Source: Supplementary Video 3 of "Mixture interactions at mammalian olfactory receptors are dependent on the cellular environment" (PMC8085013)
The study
The authors express the mouse olfactory receptor Olfr73 in rodent olfactory neurons and in cultured cells, and compare how it responds to odorants given alone or mixed, in brief or prolonged applications.

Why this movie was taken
It belongs to the prolonged-exposure tests in culture. HEK293 cells carry untagged Olfr73 and the calcium sensor GCaMP3 (brighter when calcium rises), made from one plasmid, plus the Gs/olf pathway and a mutant cyclic nucleotide-gated channel (CNGCmut). This channel opens to cAMP and lets calcium in, so GCaMP3 serves as an indirect cAMP readout. Eugenol (100 µM), a known Olfr73 agonist, is applied for 10 min. Single panel, widefield fluorescence, shown in pseudo-colour; the colour scale is not explained, but probably runs from dark blue (low) to red (high). Acquired at 1 frame per second; the file has 1000 frames. No clock, scale bar or mark of odorant onset is visible in the supplied frames.

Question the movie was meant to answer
Does GCaMP3 fluorescence in these cells change during prolonged eugenol exposure, and if so in which cells, when, and with what time course?

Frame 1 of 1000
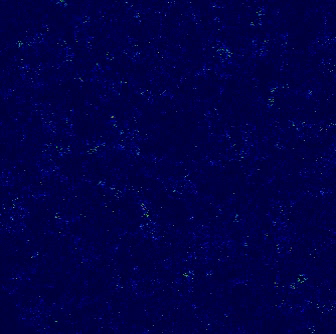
These HEK293 cells have been given a borrowed version of the olfactory transduction pathway. Eugenol binding to Olfr73 should activate Gs/olf, which drives adenylyl cyclase to make cAMP; cAMP opens CNGCmut, calcium enters from the medium, and GCaMP3 brightens as it binds that calcium. Because one plasmid encodes both Olfr73 and GCaMP3, a cell that can report should also carry the receptor, although the amounts of receptor, G protein and channel probably differ from cell to cell. The experiment asks whether ten minutes of agonist gives a sustained response, one that fades, or one that recurs. Fading could come from receptor desensitization, cAMP breakdown by phosphodiesterases, or calcium pumping and feedback, and GCaMP3 alone cannot separate these.

At present the cells appear to be at rest, with CNGCmut presumably mostly closed and cytosolic calcium low: no cell stands out as a filled, bright body, and GCaMP3 signal is limited to sparse speckle. The speckle gathers loosely into cell-sized patches, which may be cells with more resting GCaMP3 and therefore more fluctuation. If the display is baseline-subtracted, as the speckle suggests, dark areas may still hold quiet, expressing cells. Eugenol has probably not yet acted.

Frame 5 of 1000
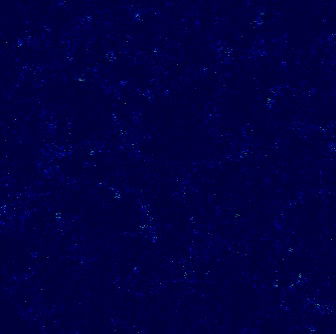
The HEK293 cells remain at rest over these first few seconds, with no sign that Olfr73 has begun to drive cAMP production and open CNGCmut. The GCaMP3 speckle strengthens briefly, then weakens across the whole field together, without any cell filling in. That argues against calcium entry, which should brighten individual cell bodies and start in different cells at different moments. GCaMP3 itself gives little smoothing here: comparison with a faster variant puts its calcium release at roughly 0.1 s at 37 °C (PMC4630588), so at one frame per second a true calcium rise lasts only as long as entry exceeds removal. A field-wide flicker this brief is more likely camera, lamp or compression noise.

The faint patches recur in the same places while the grains within them change, which supports the earlier guess that they mark cells with more resting GCaMP3. It does not show that those cells carry more receptor or will respond to eugenol. These frames serve as a baseline: a real response should exceed this flicker and persist within a cell outline.

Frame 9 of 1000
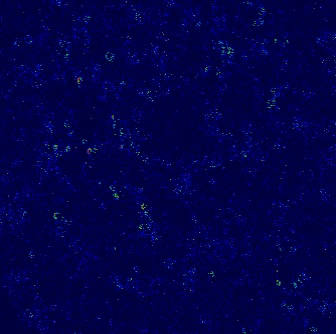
The HEK293 cells still show no convincing Olfr73 response. GCaMP3 speckle strengthens abruptly in many separate patches at once, more than in the earlier flicker, but no cell body fills in, as calcium entering through CNGCmut and spreading through the cytosol should make it do. Instead, the strongest signal sits on a few small, compact objects, probably rounded cells or bright GCaMP3 accumulations, as thin rings or crescents, several of them on the same side. If the display is baseline-subtracted, a slight shift or focus change would produce such edges without any calcium change.

Calcium entering just beneath the membrane could also make a rim, but it should soon spread inward, and cells with different amounts of receptor and channel would be unlikely to start together. The signal's brief persistence is weak evidence, because about half the frames are repeats. A response would need these outlines to fill and stay bright.

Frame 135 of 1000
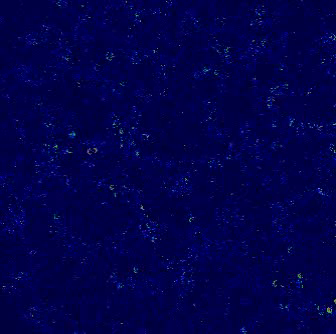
Most of the HEK293 cells remain at rest, with no population-wide sign that Olfr73 is raising cAMP and opening CNGCmut. Over about two minutes, at one frame per second, GCaMP3 speckle keeps returning in the same patches without filling them or building up. Either eugenol has not yet reached the cells or its signal is still below what CNGCmut and GCaMP3 can report; without an onset mark, these cannot be separated.

A few cells are exceptions. At the lower-right edge, one small cell gathers signal from around frame 105 and is nearly filled by the end, and a second, cut off by the image border, is also bright. A rise confined to so few cells could be spontaneous calcium activity or the most sensitive or first-reached responders. Left of the culture's centre, a compact spot climbs slowly through the interval to about a third of a strong cell's signal; such a steady gain fits calcium entering a cell better than debris drifting into focus. Nearby, the brightest rim changes from one crescent to two facing ones, which on its own does not show calcium entry.

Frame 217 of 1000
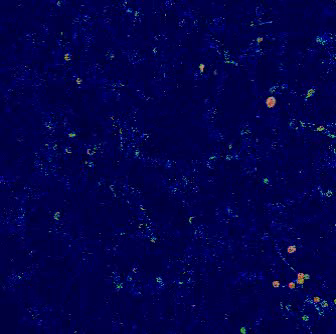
A minority of the HEK293 cells now show a real calcium rise, the pattern expected if eugenol has reached Olfr73 and cAMP is opening CNGCmut. GCaMP3 fills separate cell bodies one after another, and most then stay bright. A large cell on the right climbs over several sampled frames, while a lower-right group recruits members through the end of the interval; thin lines there may be cell processes. This slow climb fits cAMP building up against a cooperatively gated channel better than a brief release from stores. The staggered starts probably reflect unequal receptor, G protein or channel levels, although the rightward bias could also come from uneven odorant delivery or clustered transfection. One spot near the lower-right edge brightens and is soon lost, so spontaneous activity remains possible.

Some lower-right rims I attributed to movement now fill, so they marked cells and may have included early responses. Most of the field remains quiet, and without an onset mark the latency is unknown.

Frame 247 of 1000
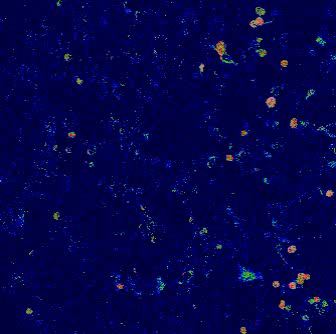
Calcium entry is recruiting more HEK293 cells while the earlier responders stay high, so the response is still growing, with no sign yet of desensitization. GCaMP3 rises in a new upper-right group and in scattered cells down the right side. The large early responder and most of the lower-right cluster hold their signal, as expected if cAMP is keeping CNGCmut open, although a saturated sensor or display could hide a modest decline.

The climbs differ: a broad, spread cell beside the lower-right cluster brightens gradually throughout and remains weaker than its compact neighbours, whereas an elongated upper cell shows patchy signal along its edge and process before its body fills abruptly near the end. Cooperative channel gating could turn a gradual cAMP rise into such a late jump. A few cells on the left and lower left also strengthen, so responsiveness is not confined to the right, but the bias persists and uneven odorant delivery remains possible.

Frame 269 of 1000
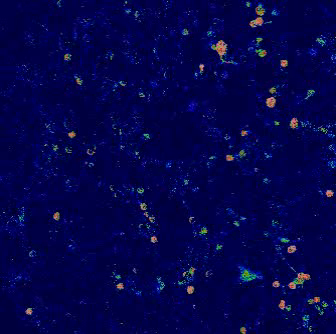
Calcium entry is still recruiting HEK293 cells, now well beyond the right side, so Olfr73 signalling continues to build in the population. GCaMP3 fills the small cell directly above the large early responder only late in this interval. Eugenol should have reached these touching neighbours almost together, so the delay favours differences in receptor, G protein, channel or sensor level over uneven delivery, at least locally. A string of cells in the lower centre strengthens from partial rims, its lowest member filling most clearly, and a cell to its lower right goes from near-invisible to bright within a few sampled frames. Two weak left-side cells also climb, easing the rightward bias, though later odorant arrival there remains possible.

Early responders stay high. The broad spread cell has stopped climbing and holds an intermediate level, so its plateau is unlikely to be display saturation; calcium entry and removal are probably balanced. No clear desensitization is visible yet.

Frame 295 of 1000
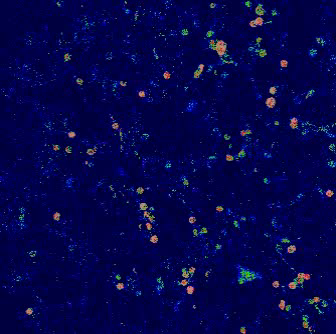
Calcium entry through CNGCmut is now recruiting HEK293 cells mainly in the centre of the culture, between the early right side and a left side that is only beginning. GCaMP3 fills more members of the lower-centre string, while several left-side cells that had shown only partial rims start to fill and reach about half of a strong cell's signal. These rims therefore marked cells that are now responding, which further weakens my early reading of them as simple movement, although rims alone still cannot locate calcium at the membrane.

Two isolated cells, one upper-centre and one right of the lower-centre string, go from faint to bright within a few sampled frames late in the interval. Such late, steep rises fit cAMP reaching the range where CNGCmut opens cooperatively. The order so far, right before centre before left, leaves room for odorant arriving from the right; but some left-side cells were already bright, so any front must act together with differences between cells.

Early responders remain high and the broad spread cell holds its intermediate level within flicker, so recruitment still outweighs any desensitization.

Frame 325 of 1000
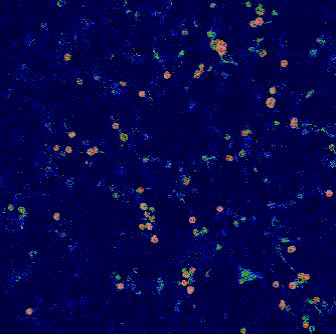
Calcium entry is still recruiting HEK293 cells in the centre and left, partly by completing responses in cells already half bright and partly through new responders. In the lower-centre string, GCaMP3 fills a cell that had shown only a crescent, and two left-side cells that were half filled become fully bright. The cell to the right of the string climbs from intermediate to high by mid-interval and holds, while the speckled cell above it rises more gradually. Clear late starters are on the left: a cell beside a faint streak develops a rounded signal around mid-interval, and two cells near the left edge emerge from speckle towards its end. These probably have weaker receptor-to-channel coupling, although later odorant arrival could still contribute at that edge.

Most early responders remain high and the broad spread cell stays on its intermediate plateau, so cAMP is probably still holding CNGCmut open. The first declines have nevertheless begun: a small early responder in the lower-right group has lost nearly half its signal, and an upper-right cell has just started to dim. Their strong neighbours hold, so each probably reflects local desensitization, cAMP breakdown or stronger calcium removal, although spontaneous fluctuation is possible.

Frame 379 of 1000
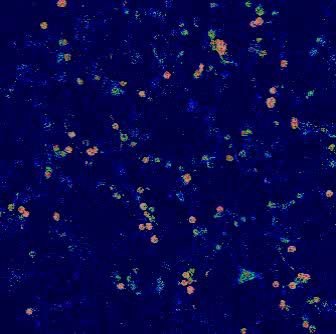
Calcium entry is now recruiting HEK293 cells on the left and in the centre, while a few earlier responders weaken, so onset and decline overlap across the population. GCaMP3 fills one of the left-edge pair early in the interval, then two cells near the upper-left border. A central cell that had been climbing slowly jumps to full brightness within about half a minute, as expected if gradually rising cAMP reaches the steep part of CNGCmut's cooperative gating. A left-side cell climbs more slowly from speckle and becomes bright only near the end. The late left-side cluster keeps later odorant arrival possible there, although long-bright neighbours still show that cell-to-cell differences matter.

Two weak upper-centre cells, an upper-right cell and the top member of the lower-centre cluster end dimmer, while adjacent cells stay high. That argues against general bleaching or odorant loss. Receptor desensitization, cAMP breakdown or stronger calcium removal could each be responsible. The large early responder remains bright, but near the display ceiling it could hide a similar decline. The broad spread cell is essentially unchanged.

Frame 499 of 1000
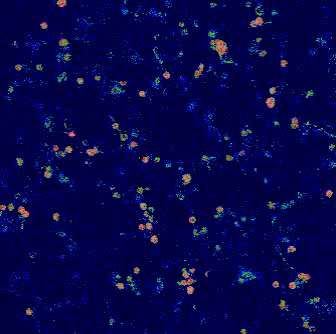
Calcium entry is still recruiting HEK293 cells, mostly weak, late responders on the left, while most established responders stay high; the population signal reaches its maximum near the end of this interval. GCaMP3 first strengthens a speckled cell left of centre. Near the upper-left border, two cells invisible until past mid-interval then climb together over several sampled frames, and a third, nearer the left edge, rises steeply at about the same time. Recruitment has now crossed the field, with typical onset roughly 100 s later in the left third than in the right. Late odorant arrival could produce that trend, but cells near the upper pair were bright long before, so low receptor, G protein or channel levels probably contribute. Spontaneous calcium rises cannot be excluded.

Decline remains patchy: the upper-right cell noted earlier is now mostly a rim, and its neighbour at the upper border is weaker too, yet adjacent bright cells persist. Weakening therefore seems to be set within each cell, by desensitization, cAMP breakdown or calcium removal. The broad spread cell slips slowly, losing about a fifth of its displayed signal, so its balance of entry and removal drifts downward. Population-wide desensitization is still not evident.

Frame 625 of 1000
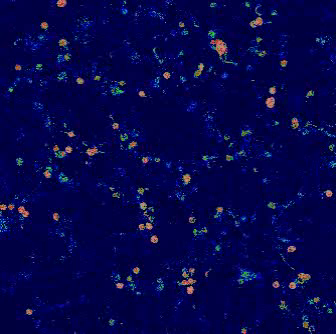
The HEK293 response has moved from recruitment to a mixed plateau: about nine in ten responders keep more than half their signal, while a minority of weak and intermediate ones slowly decline. GCaMP3 fades over several sampled frames in a cell near the left edge. Smaller losses appear in a cell closer to the upper-left border, in a left-centre cell that reverts from filled to a ring, and in a few cells on the right. This slow loss suggests that calcium removal is overtaking entry as CNGCmut activity falls, perhaps through receptor desensitization or cAMP breakdown.

The broad spread cell continues its slow slip, to about two thirds of its earlier peak. Bleaching could contribute to that, but other unsaturated cells strengthen over the same minutes, so it is not the whole explanation. Strong responders, including the large early cell, persist, although saturation could hide modest declines. Late gains are few; among them, the lower-right edge cell that flashed before the main response brightens again, so at least one cell produces repeated rises and may be spontaneously active. The whole population has not desensitized, but net growth has stopped.

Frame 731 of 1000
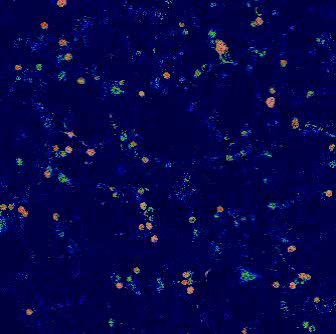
The HEK293 population passes from plateau to decline within this interval: its signal is nearly flat until about frame 695, then falls across the whole field. Until then only scattered cells fade, such as the upper cell of a touching upper-centre pair, whose GCaMP3 signal drops to a faint ring. From about frame 700 many cells in the centre, right and left dim together, including a pair right of the lower-centre string and the small neighbour of the large early responder. Cells that started minutes apart now fall almost together, which points to a shared cause. The fall begins about nine minutes after the first responses, so the end of the ten-minute eugenol application is the likeliest cause, though its timing is unmarked; cAMP would then be broken down, CNGCmut close and calcium be cleared.

A central cell stays bright until late, then shrinks to speckle over some 20 s, and a left-centre cell disappears similarly. Both brighten again in a later recording of this field, so channel closure and calcium clearance explain the losses better than rupture or detachment.

The large early responder persists and the broad spread cell stops slipping, again arguing against general bleaching. A right-edge cell and an upper-left cell strengthen, so calcium entry can still increase in individual cells.

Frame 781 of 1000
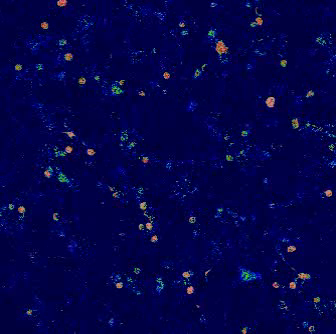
Calcium is now falling fastest across the HEK293 population, on the left, in the centre and on the right alike, and no clear new responder appears. More than a quarter of the responders lose a substantial part of their signal here, and fewer than half remain above half of their maximum. So many cells falling together fits a shared loss of drive, most simply eugenol washout followed by cAMP breakdown, better than each cell desensitizing on its own schedule; the washout itself is unmarked.

GCaMP3 drops out of the small cell above the large early responder, completing a fall of some 20-30 s that began just before, while its touching neighbour stays high. Weaker coupling could explain this, because a modest fall in cAMP would close its CNGCmut channels first. The small cell responds again in a later recording of this field, so it has not detached. Elsewhere a left-centre cell goes from filled to speckle over several sampled frames, an upper-left cell and one right of the lower-centre string weaken, and the left-edge group thins. The large elongated upper cell loses the signal from its process, and its body dims and shrinks to an intermediate level, so calcium falls in both; the thin process perhaps clears it faster.

The broad spread cell holds its signal, so the loss of drive has not silenced every cell.

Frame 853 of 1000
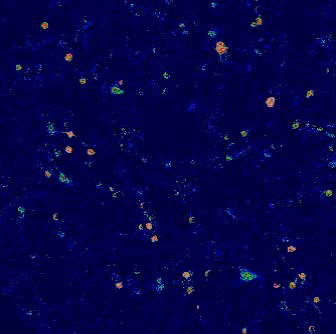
Calcium is now falling in strong responders as well as weak ones, continuing the field-wide decline at a slower rate. GCaMP3 dims through intermediate levels in several previously bright cells: one at the top border, gone by about mid-interval; a central cell, reduced to faint speckle; and, later, an upper-centre cell and one near the left edge. Such graded losses fit CNGCmut closing as cAMP falls while calcium is pumped out, better than detachment or rupture. The top lower-centre string cell shrinks to a partial rim, and two lower cells weaken near the end.

Unequal starting levels of cAMP and channel probably stagger these losses after a common loss of drive: a cell with cAMP far above what its channels need stays open longer while the messenger is broken down. At one frame per second, ten minutes of eugenol would have ended by now, so washout is the simplest common cause, although receptor desensitization could add to it and the solution change is unmarked.

The large early responder and broad spread cell persist, and a speckled left-side cell strengthens weakly at the end, arguing against uniform bleaching.

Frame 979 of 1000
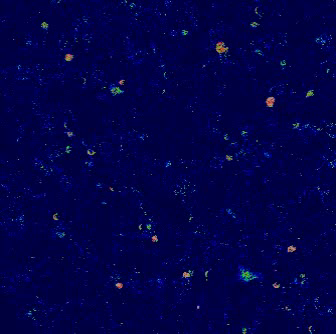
Calcium is now falling across much of the responding HEK293 population, including cells that had held strong signals, and sustained recruitment is not evident. On the left, a compact cell loses its GCaMP3 signal first, while its spread, intermediate neighbour fades gradually to speckle. That unsaturated, graded loss fits CNGCmut closing as cAMP falls and pumps clear calcium, better than detachment. Nearby, one cell hollows to a rim, whereas two others stay bright until a steep late drop; cooperative channel closure could cause this, or saturation may have hidden an earlier decline.

Most of the lower-right cluster also fades, though it contained early responders, so the order of loss does not simply reverse the order of onset. The elongated upper cell weakens modestly.

The large early responder starts to dim late in the interval, after a flat, near-ceiling signal, so even the strongest cell is losing calcium or falling back into the display's range. The broad spread cell holds its intermediate level, again arguing against uniform bleaching. The field-wide timing favours eugenol washout as the main cause, but receptor desensitization and the rate of cAMP breakdown cannot be separated from it.

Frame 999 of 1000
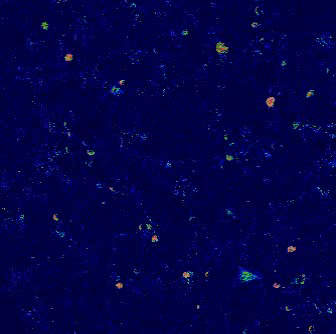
The HEK293 population is still declining as the movie ends, with calcium removal outpacing entry in most cells while about one responder in seven keeps more than half its maximum. GCaMP3 fades gradually in the spread cell of the touching upper-left pair, thins to sparse speckle in two small left-centre cells, and drops steeply in an early responder at the lower edge. The large early responder and the elongated upper cell slip modestly. The broad spread cell holds, and its unsaturated signal shows that raised calcium can be sustained. The lower-right edge cell that flashed at the start shows another faint rise, so its activity may be independent of eugenol.

Over the whole movie, most responders start at staggered times over several minutes, hold a plateau, and begin to fall within a much shorter window starting near frame 700. Unequal receptor, G protein and channel levels probably explain much of the spread in onset. The near-common fall, about nine minutes after the first responses, fits the end of a ten-minute application, whereas the scattered earlier fading is more likely desensitization, cAMP breakdown or stronger calcium removal. Without an onset mark or a receptor-free control, attribution to eugenol and Olfr73 remains an inference.

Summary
These HEK293 cells carry a rebuilt olfactory pathway. Eugenol on Olfr73 should activate Gs/olf and adenylyl cyclase; cAMP then opens CNGCmut, and GCaMP3 reports the calcium that enters. Times assume one second per frame.

Apart from a few cells, the culture stayed near rest for at least two minutes (frames 1-135). Of about 170 responders, some 17% had passed half of their own maximum by frame 217 (3.6 min), mainly on the right, 71% by frame 325 (5.4 min) and 91% by frame 499 (8.3 min), with weak left-side cells joining last. Typical onset was roughly 100 s later in the left third than in the right. Uneven odorant arrival could contribute, but in a second recording of the same field (Supplementary Video 4) cells start in a similar order even after this trend is removed, so much of the stagger probably belongs to the cells.

The population signal was nearly flat from about frame 350 to 690, with scattered fading in a minority. It then fell across the whole field, to 45% of responders above half at frame 781 (13 min) and 15% at the end.

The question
Largely answered. GCaMP3 fluorescence rises in many cells, strongly in compact ones and less in a broad spread cell. Frames 1 and 135 show baseline, 217-325 recruitment, 350-690 the plateau, and 700-999 the decline. Most responses last for minutes. One lower-right edge cell instead flashes near frame 147, rises again around 600 and faintly at the end, and may be spontaneously active.

About 550 s separate the first widespread responses from the common fall, and a similar interval appears in Video 4, which also used a ten-minute application. Onset is spread over several minutes, yet half the cells begin to fall within about a minute of each other, regardless of when they started. Washout is therefore the likeliest cause of the main decline, and most cells show little desensitization before it. The earlier, scattered fading may be desensitization, cAMP breakdown or stronger calcium removal. Onset and washout are unmarked, the brightest cells may saturate the display, and no receptor-free control is shown, so exact latency and dependence on Olfr73 remain unresolved.

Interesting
First, touching cells differ in timing. The small cell above the large early responder fills only between frames 247 and 269 and is lost by about 745, while its neighbour persists. The small cell responds again in Video 4, so it was not lost from the dish. Unequal coupling could set both threshold and duration (difference clear, cause moderately likely), although across the culture late starters do not fall sooner. Tagging receptor and channel, and applying forskolin to bypass the receptor, would test this.

Second, the broad spread cell holds an unsaturated, intermediate signal that slips by about a third between frames 300 and 660, then partly recovers while most cells are fading (time course clear, cause uncertain). A shifting balance of calcium entry and removal could do this; bleaching alone could not produce the recovery. A ratiometric calcium sensor and removal of external calcium would help.

Third, a few cells stay high after most have faded, and most of these show little further rise in Video 4, whereas most cells that recovered respond again. Because the display probably shows change from a starting baseline, they may still be elevated, retain cAMP, have lost calcium control, or have stopped responding (association moderate, cause uncertain). Longer imaging after marked washout, with a direct cAMP sensor and a viability dye, would distinguish them.

